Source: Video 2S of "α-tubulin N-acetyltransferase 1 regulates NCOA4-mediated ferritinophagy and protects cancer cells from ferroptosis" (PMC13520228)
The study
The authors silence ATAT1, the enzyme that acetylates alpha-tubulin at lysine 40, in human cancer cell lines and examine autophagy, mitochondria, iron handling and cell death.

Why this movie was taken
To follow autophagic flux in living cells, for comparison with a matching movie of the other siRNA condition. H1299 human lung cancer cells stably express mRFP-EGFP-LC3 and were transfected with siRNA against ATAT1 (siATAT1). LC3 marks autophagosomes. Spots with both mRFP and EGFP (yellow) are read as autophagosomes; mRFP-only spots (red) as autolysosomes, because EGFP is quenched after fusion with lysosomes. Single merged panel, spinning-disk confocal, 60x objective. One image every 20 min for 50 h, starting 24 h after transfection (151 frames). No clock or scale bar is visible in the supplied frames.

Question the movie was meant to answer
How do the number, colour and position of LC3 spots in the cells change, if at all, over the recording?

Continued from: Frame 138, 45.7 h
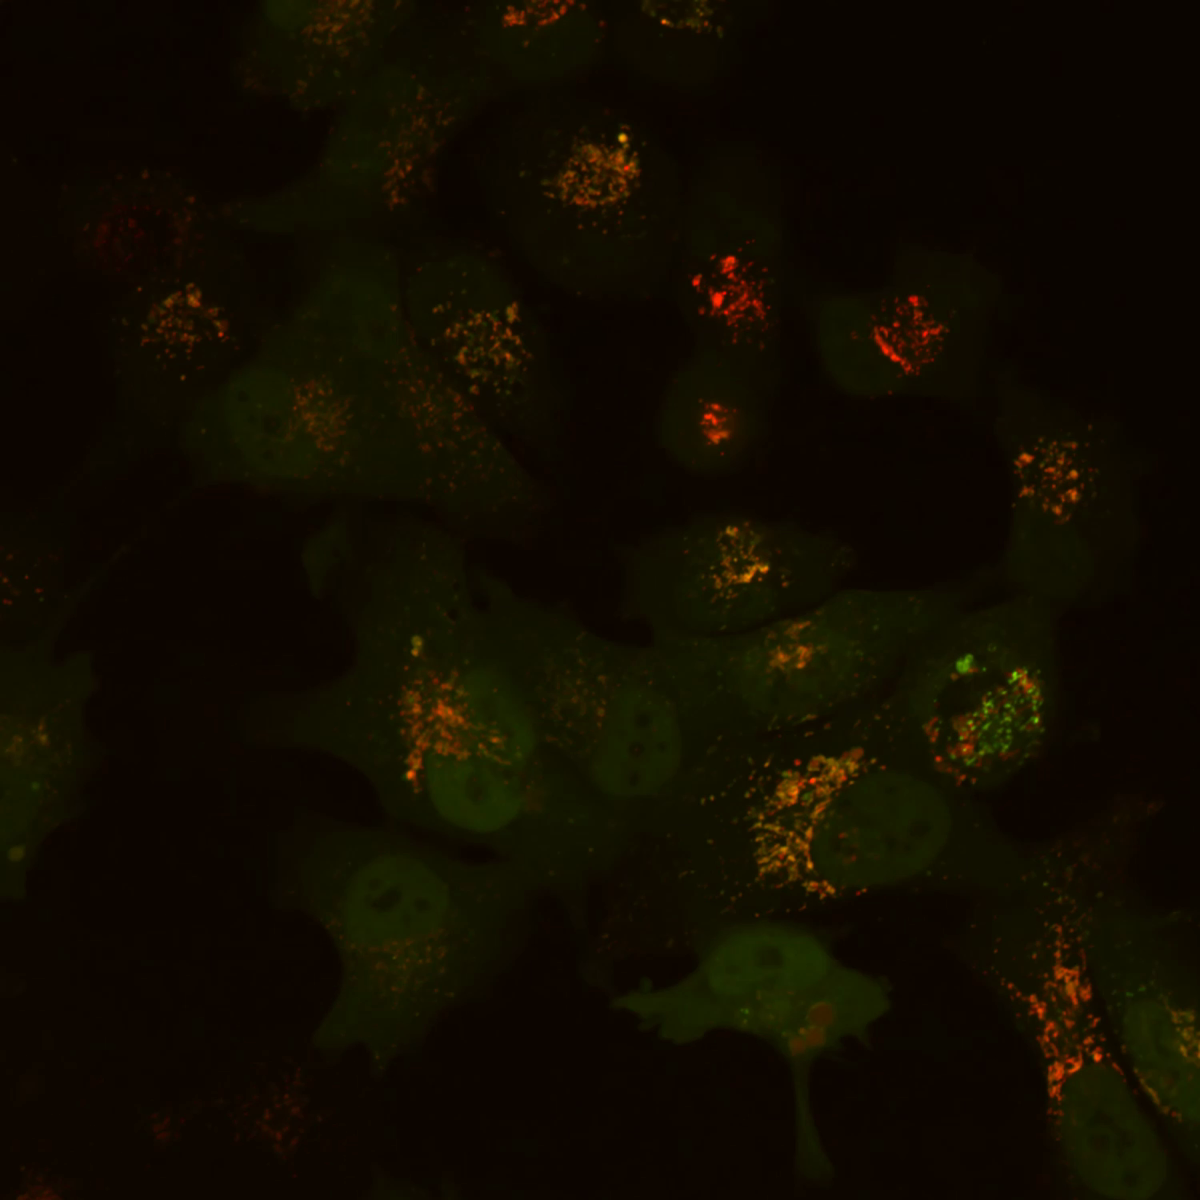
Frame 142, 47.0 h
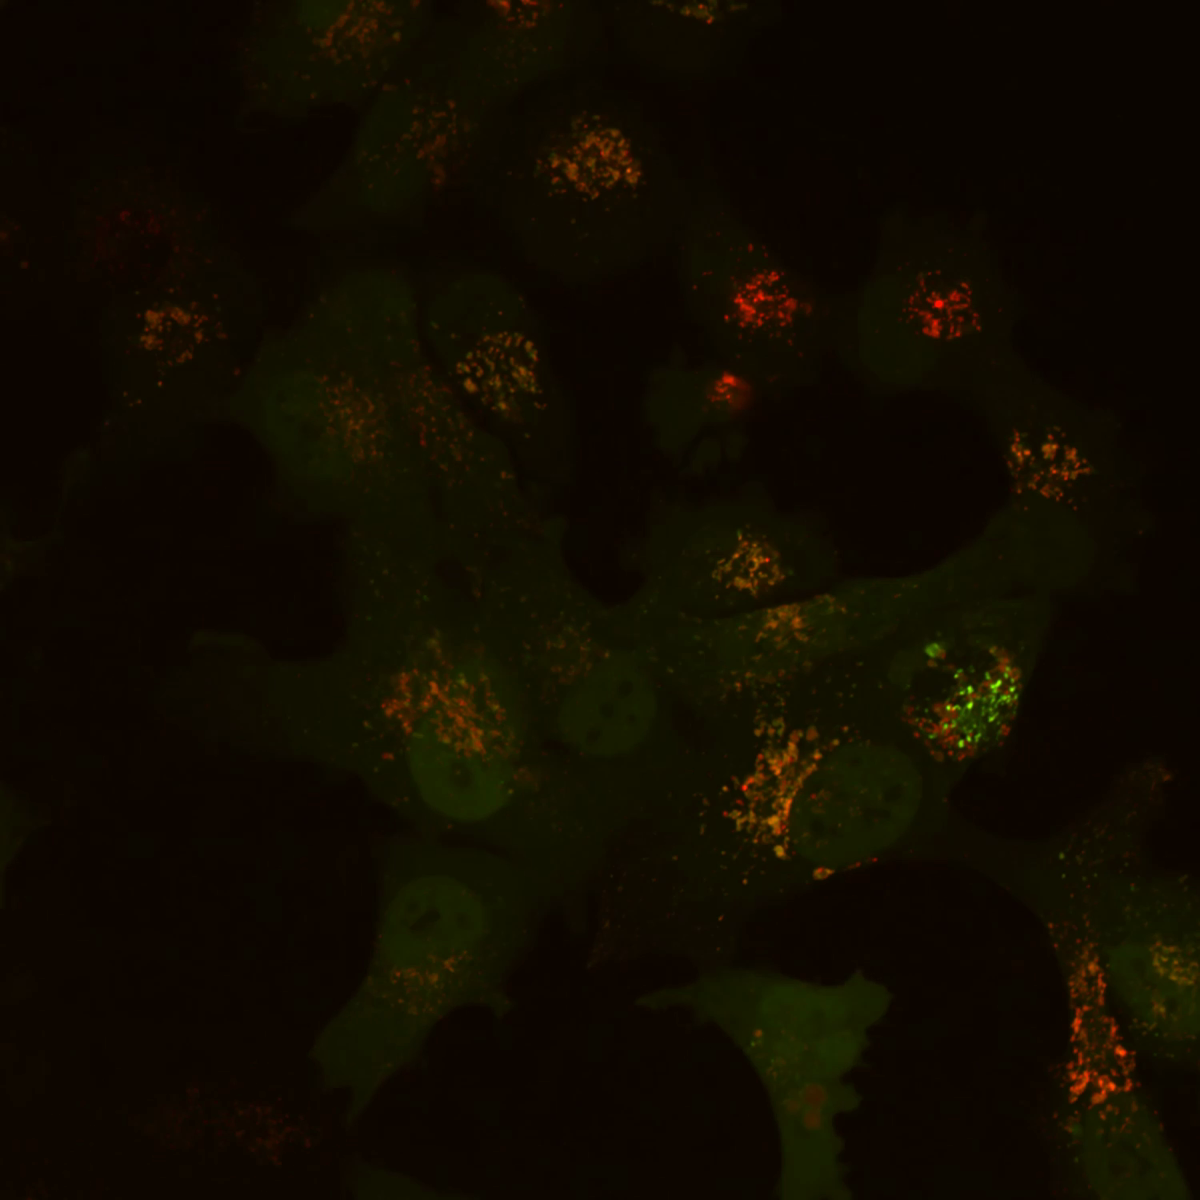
The central cell is probably passing through mitosis. It stays round for about an hour, its bright autolysosome cluster breaks into scattered foci at 46.3 h and nearly vanishes at 46.7 h, then a compact mRFP-dominant cluster is visible again at 47 h, beside a flatter body with lobed edges. Daughters that emerged at 15.3 h had the same lobed edges after a similar time, so the lobes look like post-mitotic respreading rather than death. A second daughter is not yet resolved, so detachment and reattachment remain possible. Such a quick return suggests that much of the cluster left the focal plane rather than being degraded.

In the cell with the EGFP-dominant body, smaller EGFP-rich spots brighten, mainly by 46.3 h, while mRFP-rich spots persist beside them. New autophagosomes or non-acidic compartments are thus building up alongside working lysosomes. The large body persists.

The diffuse-LC3 cell at the bottom shifts its body into its former tail, carrying rounded mRFP-dominant compartments, probably large autolysosomes, along. The large left-hand cell loosens its cluster over the nucleus.

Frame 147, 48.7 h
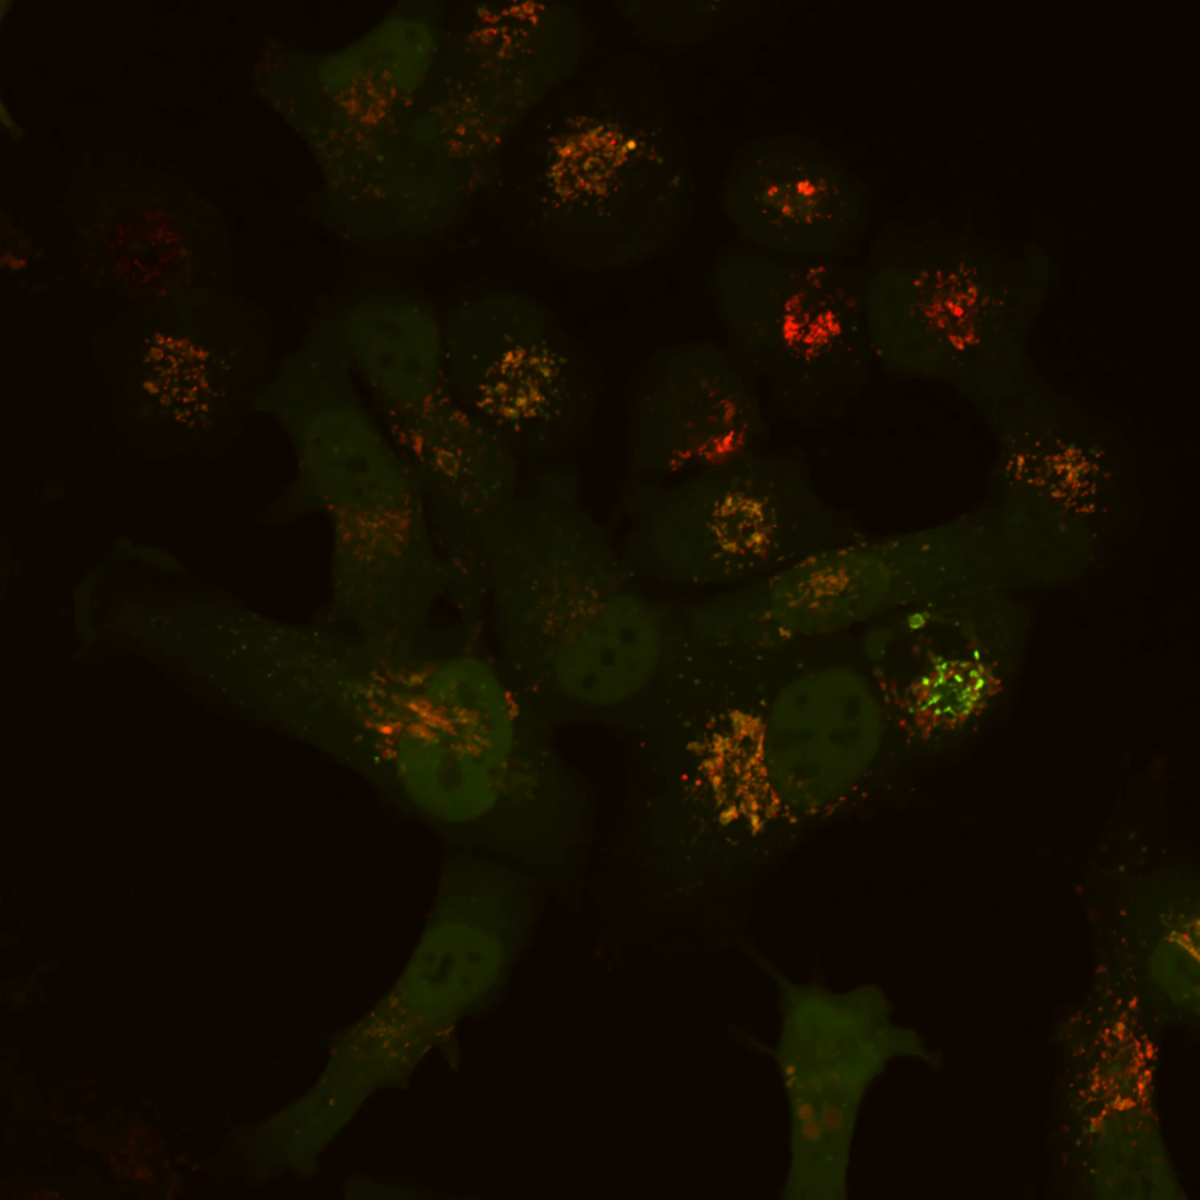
The central cell's rounding now looks like a division. Its lobed outline smooths by 47.3 h, its compact mRFP-dominant cluster broadens by 47.7 h, and then it bends into a curved band as the cell flattens, so lysosomal acidification survived the shape change.

A second mRFP-rich cell, probably its sister, emerges beyond the upper mRFP-rich neighbour. A blurred mRFP-rich patch lies over that neighbour at 47.3 h, and from 47.7 h a separate cell sits just above it. The new cell's mRFP-to-EGFP spot ratio, about 5, is near the central cell's before rounding, about 6, and well below the neighbour's, above 11. By 48.7 h the new cell and the central cell hold similar amounts of mRFP spot signal, together close to what the central cell held before. No cleavage is visible, so a cell settling into focus is not excluded, but the sister probably crawled across the neighbour.

In the cell with the EGFP-dominant body, that body still looks ring-like, and EGFP-rich spots stay within a fringe of mRFP-rich ones, so the two LC3 populations coexist stably. The large dual-positive cell packs its spots against the nucleus without clear further acidification. The large left-hand cell extends a long protrusion as its spots realign into rows, probably along microtubules.

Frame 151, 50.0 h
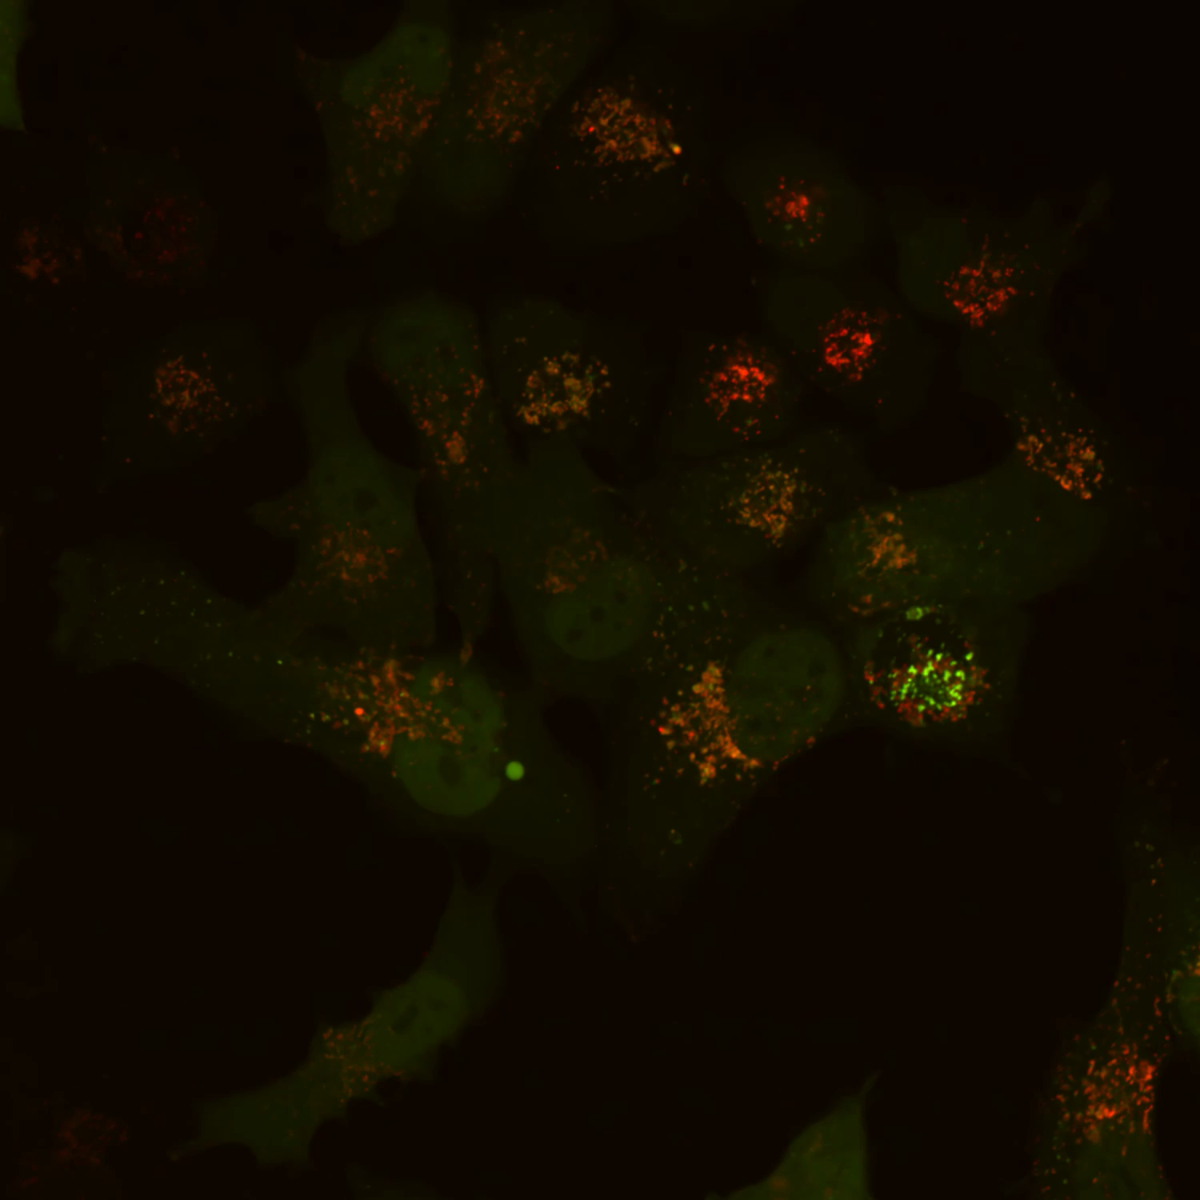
The large left-hand cell forms a second kind of EGFP-dominant structure as its rows of spots fall back into a looser juxtanuclear cluster. An irregular, EGFP-rich patch beside its nucleus at 49 h, where only a dim patch lay before, becomes a smooth, filled sphere by 49.3 h and persists. Lacking the hollow look of its neighbour's body, it may be a condensed LC3 aggregate, though a nuclear or cytoplasmic bleb is possible.

The central cell rounds its curved band into a compact mRFP-dominant cluster, and its probable sister keeps one too, so transport and acidification continue after the apparent division. In the large dual-positive cell, the cluster loosens and leans slightly toward mRFP while small EGFP-retaining spots appear outside it, probably new autophagosomes forming as older ones acidify. The cell with the ring-like body still keeps EGFP-rich spots within an mRFP-rich fringe.

Over 50 h, LC3 spots build up and cluster reversibly, with acidification differing between cells. Whether ATAT1 loss causes this requires comparison with the matching movie.

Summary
Autophagosomes form around cargo, move inward, probably along microtubules, and fuse with lysosomes, where acid quenches EGFP while mRFP persists. At 0 h most cells already hold small, mRFP-leaning juxtanuclear clusters. From about 3.3 h dual-positive autophagosomes build up faster than they acidify or clear, across most of the group by 12.7 h. Divisions, mainly from about 14 to 16.7 h, scatter spots before rounding, and most daughters regather them within about an hour. By 25 h large clusters persist, some dual-positive and others mRFP-leaning. From about 28 h the whole field shifts toward mRFP, so acidification catches up while degradation probably lags. The top cell collapses within 20 min at 30 h and probably dies: its remnant fades without respreading and leaves view. A lower-right cell divides at 28 to 28.7 h. The central cell rounds at 45.7 h and respreads by 48.7 h, and a probable sister appears at 47.7 h, so this was most likely mitosis. EGFP-dominant bodies appear in a few cells from about 39 h.

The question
Number: spots cover about 0.4% of cell area at 0 h, 2.5% at 25 h and 2.7% at 50 h. Colour: the mRFP-to-EGFP ratio of the spots is 2 to 3 in the first 3 h, about 1.3 at 6 to 10 h, 1.4 to 1.5 until 27 h, then climbs to about 3 by 43 h. Position: mainly juxtanuclear throughout, with temporary rings, bands and rows. Inward transport and acidification therefore both operate, unevenly between cells.

The matching movie, the siNEG control if file order is right, shows the same late shift toward mRFP, from about 1 to 3. That shift is therefore not specific to this condition; culture age or imaging could drive it. Diffuse EGFP stays steady, which argues against bulk bleaching, although new synthesis could hide some. The difference is in amount: at matched times this movie has about twice the spot area per cell area, already 1.7 times at 0 h, and similar diffuse EGFP. More LC3 spots with acidification intact would fit slower clearance or faster formation. In glucose-starved fibroblasts, ATAT1 knockdown instead dispersed autophagosomes [PMC8119952]; no such dispersal is seen here. One field per condition, unknown knockdown and no lysosomal inhibitor leave an ATAT1 effect suggested, not shown.

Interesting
One cell keeps EGFP-rich spots within an mRFP-rich fringe, with a ring-like EGFP-dominant body (39 to 50 h). Some LC3 compartments may escape fusion or acidification while others mature. Bright EGFP bodies also occur in the matching movie, so they need not depend on the siRNA. LAMP1 and LysoTracker imaging, plus electron microscopy of the body, would test this.

Sisters born between 15 and 17 h diverge in three pairs. Their spot colours start alike, but by 25 h ratios are about 1.8 to 1.9 in one sister and 1.2 to 1.3 in the other, and each mRFP-leaning sister began with more spots, up to 3 to 5 times more in two pairs. They may inherit unequal lysosome loads; unequal lysosome inheritance is known in human neural stem cells [PMC8836802]. I am fairly sure of the divergence, less of its origin. Tracking labelled lysosomes through many divisions, against unrelated cell pairs, would test this.

The top cell turns EGFP-dominant from about 26 h, four hours before it collapses. Its spots first lose mRFP while keeping EGFP and its diffuse EGFP rises, so simple recovery of EGFP in de-acidified lysosomes does not explain it; membrane LC3 being released or new reporter may mark stress. This is one cell. A lysosomal pH probe with caspase, membrane-integrity and lipid-peroxidation reporters would separate these routes.

